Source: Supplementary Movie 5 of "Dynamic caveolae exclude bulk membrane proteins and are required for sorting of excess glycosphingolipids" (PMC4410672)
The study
The authors edit the genome of mouse NIH3T3 fibroblasts so that two caveolar coat proteins carry fluorescent tags at endogenous expression levels, and use these cells to study the behaviour of caveolae, small flask-shaped invaginations of the plasma membrane, and their possible part in endocytosis.

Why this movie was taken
It follows both coat proteins together with a cargo added from outside. The live cell expresses caveolin-1-GFP and cavin-1-mCherry and has been labelled continuously, from 15 min before imaging, with cholera toxin B subunit (CTB-alexa647), which binds the glycosphingolipid GM1. Total internal reflection (TIR) imaging shows mainly a thin layer next to the coverslip. Four panels show the same field, left to right: caveolin-1-GFP, cavin-1-mCherry and CTB in greyscale, then the colour overlay (green, red and blue respectively). Red arrowheads, present in some frames, were added by the authors to point out structures of interest. Acquired at 1 Hz, played at 15x real time. No clock or scale bar is visible in the frames provided.

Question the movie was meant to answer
How do structures carrying the caveolar proteins behave over time, and how does their signal relate to that of CTB?

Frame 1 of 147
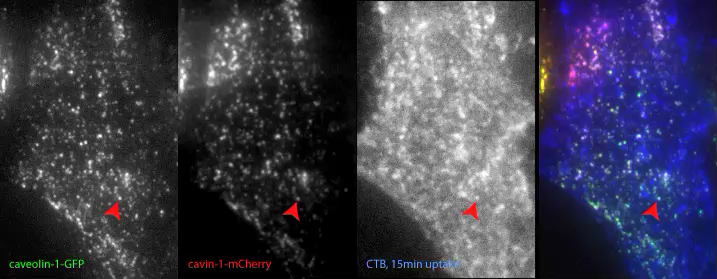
This fibroblast's ventral plasma membrane is studded with caveolae, flask-shaped pits that caveolin-1, inserted in the membrane's inner leaflet, builds together with cholesterol, while cavin-1 assembles around them as a peripheral coat. Both proteins are tagged at endogenous levels, so the puncta should reflect normal coat abundance. From other work, most caveolae stay at the surface for long periods, some clustered, while a minority bud off and may return or fuse with endosomes [PMC7939723]. CTB binds GM1 on the outer leaflet and, being continuously present, marks both the surface and whatever has been internalised over 15 min. The experiment asks whether coat-bearing structures move, and whether they concentrate or carry this cargo.

Here the two coat proteins form many discrete spots with broadly matching distributions, including a dense row along the cell's free edge, as expected for assembled caveolae. Their ratio varies regionally, with cavin-1 relatively strong in one upper cluster, though uneven illumination could contribute. CTB instead covers the whole membrane, so GM1 is clearly not confined to caveolae, but about two fifths of caveolin-1 puncta sit on locally raised CTB, against under a tenth expected by chance. The structure at the arrowhead's tip carries all three: it is among the brighter caveolin-1 puncta, has the same share of cavin-1 as its neighbours, and coincides with a small CTB spot. It could be a cluster of surface caveolae or a coated vesicle or endosome, and only its movement can begin to distinguish these.

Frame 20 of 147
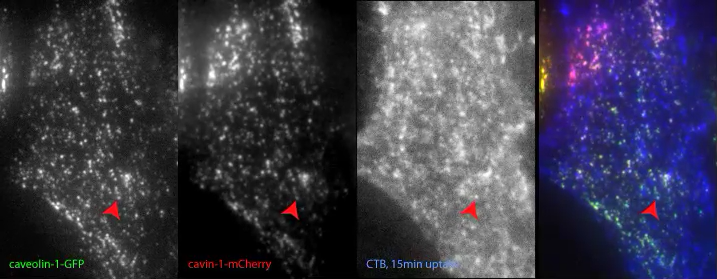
Most of the caveolae hold their positions over this interval, roughly 19 s if each frame is one acquisition. The row along the free edge and the clusters in the upper part of the cell keep their arrangement, and close to nine in ten puncta of either coat protein are still in place after such an interval. This fits assembled coats held in place, probably by links to cortical actin; in other work filamin A joins caveolin-1 to actin and restricts the sideways movement of caveolae [PMC7054752].

The CTB landscape turns over faster: only about three fifths of its local bright spots survive the same time. The broad flank of the oblique ridge narrows while the ridge itself persists. No matching rearrangement of the coats is evident, so much of this probably reflects membrane folds shifting toward or away from the coverslip, or endosomes passing through the TIR layer.

The arrowed structure stays put, but from about frame 12 its caveolin-1 and cavin-1 weaken together by about a third, and its CTB by less. Because both coat proteins drop in step, the whole structure may have shifted slightly away from the coverslip; partial loss of coat or a change in local cluster size is also possible. It is not undergoing sustained transport, and a tethered vesicle and a surface cluster both remain possible.

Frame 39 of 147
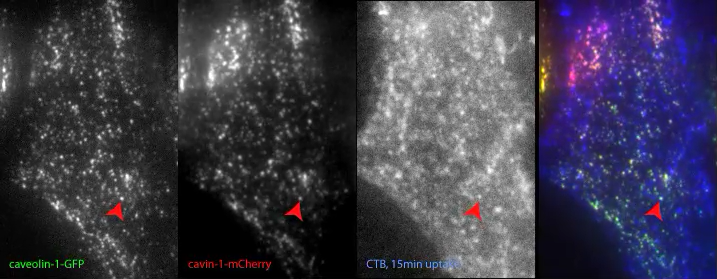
The arrowed structure regains its signal: by about frame 25 caveolin-1 and cavin-1 are both back to, or above, their starting brightness, with CTB still at the same spot. A fall and recovery shared by both coat proteins fits a structure that moved slightly away from the coverslip and returned, rather than one that shed its coat. Its cavin-1 share equals that of neighbouring caveolae, and both coat signals are about two and a half times those of a typical nearby punctum, so it probably contains several caveolar units, as a cluster or a coated endosome would. It stays nearly still, then makes a small step away from the free edge at the very end, and the arrowhead follows it. Such a brief step could be a budded structure slipping its tether, or a surface cluster drifting with the membrane.

Most other caveolae remain in place. In the upper cavin-1-rich cluster, however, the puncta shift relative to one another and form a more arc-like group in both coat channels, probably as the underlying membrane and cortex deform. Meanwhile CTB dims at the lower end of the oblique ridge, while a streak on the opposite side sharpens into a thin line, consistent with continued membrane folding.

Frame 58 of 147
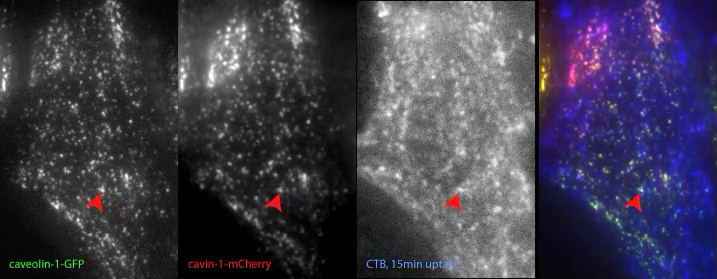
The arrowed structure now behaves like a mobile carrier. It edges farther at first, then reverses at about frame 41, covers most of its distance over the next few seconds, nearly pauses, then takes a shorter step and stops beside a resident caveola, travelling broadly parallel to the free edge. Caveolin-1, cavin-1 and CTB move together throughout, so the coat is retained and the GM1-bound cargo travels with it. Neighbouring caveolae largely keep their places, which argues against cell or stage drift and favours a budded group of caveolae or a small endosome carrying coat and GM1. The run and pause would fit intermittent motor-driven transport, but a cluster released from its cortical tether and sliding in the plasma membrane is not excluded, since CTB also labels the surface.

The oblique CTB ridge largely fades while a rounded central area darkens within a brighter, curved margin. The coats show little matching redistribution, so the ventral membrane is probably still changing its folds or distance from the coverslip.

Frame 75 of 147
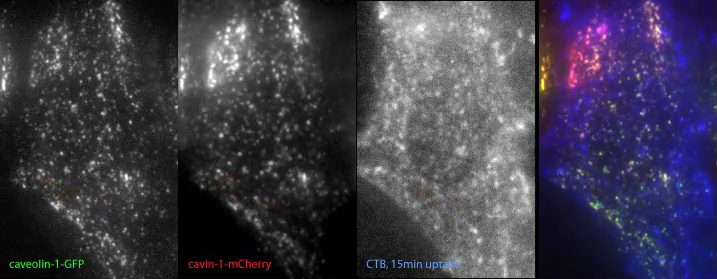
The tracked carrier sets off again after resting for about 3 s. It runs fast roughly along the free edge, covering about four punctum widths per second (about 1 µm/s if puncta are diffraction-limited), halts for about 3 s, then takes another fast run toward the cell's side corner. In about 8 s it passes many caveolae that keep their places. The speed, the stops and the single overall direction favour motor-driven transport of a budded carrier over free diffusion in the membrane.

Caveolin-1 and cavin-1 travel together to the last marked position, at frame 69, so the coat stays on during transport. CTB follows through the first run and the halt, weaker than before, until about frame 67; on the final run it cannot be told from the surrounding membrane. As the carrier leaves, a coated punctum stays behind at its old resting place, but this was the neighbour it had stopped beside. A few seconds after the arrowhead is gone, a brief coated spot moves within the side corner; it may be the same carrier reappearing, but the link is not visible. Neither fusion nor uncoating is shown.

The CTB-bright margin around the dim central area becomes patchier while the coats there stay put, consistent with further membrane relief changes.

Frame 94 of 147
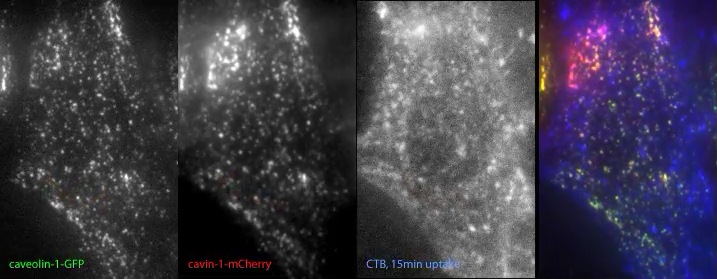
A second coated carrier, not marked by the authors, sets out from near the free edge at about frame 83. Caveolin-1, cavin-1 and CTB move together as it heads toward the tapering lower part of the cell, opposite to the first carrier's direction, running for about 4 s, resting, then creeping on. Cargo-bearing caveolar carriers can therefore move either way along this side of the cell. This one is about as bright as an ordinary punctum, so it may hold a single caveola or only a few. In the side corner another bright coated spot appears from about frame 79, flickers, and then holds its place from about frame 87. It could be the earlier carrier docking there, but its CTB is not distinct and its origin cannot be traced.

Most other caveolae stay anchored: the free-edge row, the bright cluster beyond the dim central area and the cavin-1-rich upper group keep their arrangement.

Near the tapering lower part, one bright CTB spot barely moves, while a smaller neighbour is lost from view. A spot then appears farther away, and later shifts to beside the stationary one. The stationary spot carries neither coat protein above background and the smaller ones show no consistent coat, so these are probably endosomes of caveola-independent traffic. Around the dim central area, CTB resolves into a thin oblique streak while the adjoining region darkens, as a membrane fold or tubular endosome could produce.

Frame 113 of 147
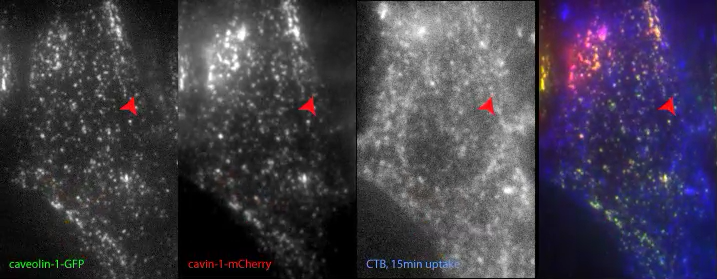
Another carrier runs along the free edge in the first carrier's general direction, and it too carries coat and cargo. The arrowhead returns at frame 106, and over about 4 s caveolin-1, cavin-1 and CTB advance together past edge caveolae that hold their places, at some three punctum widths per second. By frames 111 to 112 the spot is lost against the dense edge row; it may have docked there or left the TIR layer. Repeated fast travel along this route would fit transport on shared cytoskeletal tracks, though none is labelled. Meanwhile the unmarked carrier of the previous interval runs farther into the tapering lower part by about frame 100 and slows, and the coated spot held in the side corner vanishes at about frame 104. From frame 111 the arrowhead marks the cell's opposite flank, too far away to be a continuation and so a different candidate, not yet clearly moving.

Most caveolae stay anchored. CTB compartments turn over more: in the tapering lower part the tethered bright spot persists to about frame 110 and then fades, its neighbour dims more slowly, and another brightens on the opposite flank. Endosomes moving through the TIR layer would explain this, without evidence that these spots are related. The streak in the dim central area also fades.

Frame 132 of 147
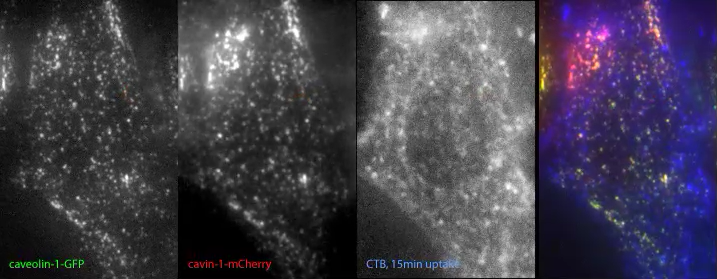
The newly marked candidate on the opposite flank makes a brief excursion. Between about frames 114 and 117 a spot with caveolin-1 and cavin-1 separates from resident puncta and moves toward the cell's upper part, then halts. A bright CTB spot moves with it and stays at the stopping point, so this structure also carries cargo, although a second, static CTB spot beside the path blurs its start. At frame 124, about 7 s after halting, both coat signals drop within a second to the level of the resident punctum already there, while neighbouring puncta do not change. The structure has probably left the TIR layer or moved on, since both coat proteins disappear together; uncoating alone would not be expected to remove caveolin-1. CTB-bright membrane persists close by.

Most caveolae stay fixed, although the cavin-1-rich upper group spreads along its outer flank, probably with local membrane deformation.

By frame 132 the dim central area is darker in CTB and ringed by CTB-bright puncta. Coat puncta persist inside it, so the ventral membrane there still lies partly within the TIR layer, but they are fewer than at the start and the coat signal has also fallen relative to the margin. Fewer CTB-loaded endosomes beneath the nucleus could contribute, but a membrane lifting slightly, or a slow change in imaging depth that exposes the nucleus's shadow, would dim all three signals.

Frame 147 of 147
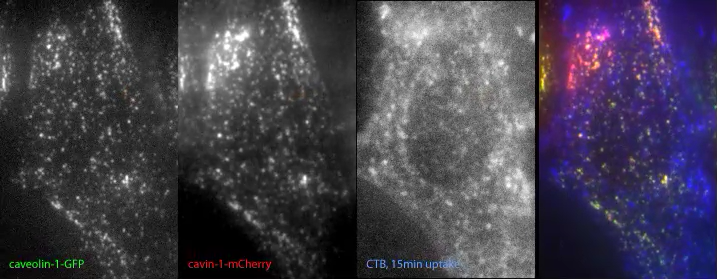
CTB-loaded membrane keeps reorganising while the caveolae stay anchored. On the flank beyond the brightest coat cluster, separate CTB patches resolve by about frame 136 into a ring around a dim centre, still recognisable as an open ring at 142, which has broken back into patches by the end. This could be a large endosome or macropinosome labelled along its limiting membrane, a fold seen edge-on, or endosomes briefly gathered together. Neither coat protein forms a ring there; a small horseshoe of coat puncta lies beside it, nearer the cell's centre, but was present before the ring formed, so caveolar coats probably do not shape it. Below the dim central area, small CTB spots come and go.

The upper cavin-1-rich group, free-edge row and bright cluster all persist, with no new marked carrier. Overall, the movie supports mostly stable caveolae with a handful of mobile structures. Each of the three marked structures kept both coat proteins and carried CTB for at least part of its journey, as did one unmarked carrier, so caveolar carriers can transport GM1-bound toxin. Most short-lived CTB spots show no distinctive coat, however, so caveolae need not be CTB's main carrier here; from other work, cholera toxin does not enter by caveolae alone [PMC7939723].

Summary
Caveolin-1 in the membrane and its cavin-1 coat mark caveolae on the fibroblast's underside, while CTB bound to GM1 labels the surface and internalised membrane. Assuming one acquisition per frame, the movie spans about 146 s. Most caveolae stay within a lasting arrangement, including the free-edge row and upper clusters, probably held by the cortex, although the upper cavin-1-rich group deforms. One bright structure carrying caveolin-1, cavin-1 and CTB stays nearly still, dims and recovers in both coat signals, slips at about 38 s, then moves in runs and pauses along the free edge until its last marked position at about 68 s. An unmarked structure with all three signals moves the opposite way from about 82 to 99 s. A second marked structure runs along the edge at about 105–109 s; a third, on the opposite flank, steps at about 113–116 s, halts, and is lost from view at about 123 s. CTB-bright structures appear, fade and rearrange more often, including a transient ring at about 135–141 s. A central area dims, most in CTB but also in the coats, and is rimmed by CTB puncta by the end, while some coat puncta persist inside it.

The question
The movie answers this in good part. Caveolin-1 and cavin-1 largely coincide, and nearly nine in ten coat puncta are still in place after 19 s, against about three in five CTB spots. Over the whole movie roughly half of the coat puncta can be followed, most of these shifting by only about one punctum width, so the arrangement is stable but not frozen. Mobile structures are a handful among about 200 puncta: the clearest runs are in frames 40–69, 83–100, 106–110 and 114–117. All four keep both coat proteins while moving and carry CTB for at least part of the way, so the coat is not shed before transport and GM1-bound cargo travels with it. CTB covers the membrane; it is raised at a quarter to two fifths of caveolin-1 puncta, more than chance, yet most short-lived CTB spots show no distinctive coat. Surface and internalised CTB cannot be separated here, so budding, endosomal fusion and caveolae's share of uptake remain unresolved.

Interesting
1. The cavin-1-to-caveolin-1 ratio is nearly twice as high in the upper cluster as along the free edge. Caveolae may differ in coat composition or assembly, but uneven illumination or out-of-focus cavin-1 could explain it; diffuse cavin-1 background also rises through the movie. Confidence in a biological cause is low. Flat-field correction and swapped fluorophores would test it.

2. Coat puncta on the upper opposite flank form a more continuous row by frames 113–147, while CTB-labelled membrane beyond it carries few coats. Caveolae may gather along a cortical boundary or retracting margin, or the outer membrane may belong to another cell. Confidence in the pattern is moderate, in the cause low. Labelling actin and the cell outline, then inhibiting myosin II, would help.

3. Carriers run in both directions along the free edge, the fastest at about four punctum widths per second (about 1 µm/s if puncta are diffraction-limited). The first is about two and a half times as bright as a typical punctum, the unmarked one about as bright as one, so mobile structures may range from one caveola to several. Shared microtubule tracks are possible; lateral sliding is not excluded. Confidence in the runs is high, in motor transport moderate. Imaging microtubules, adding nocodazole and quenching surface label would discriminate.

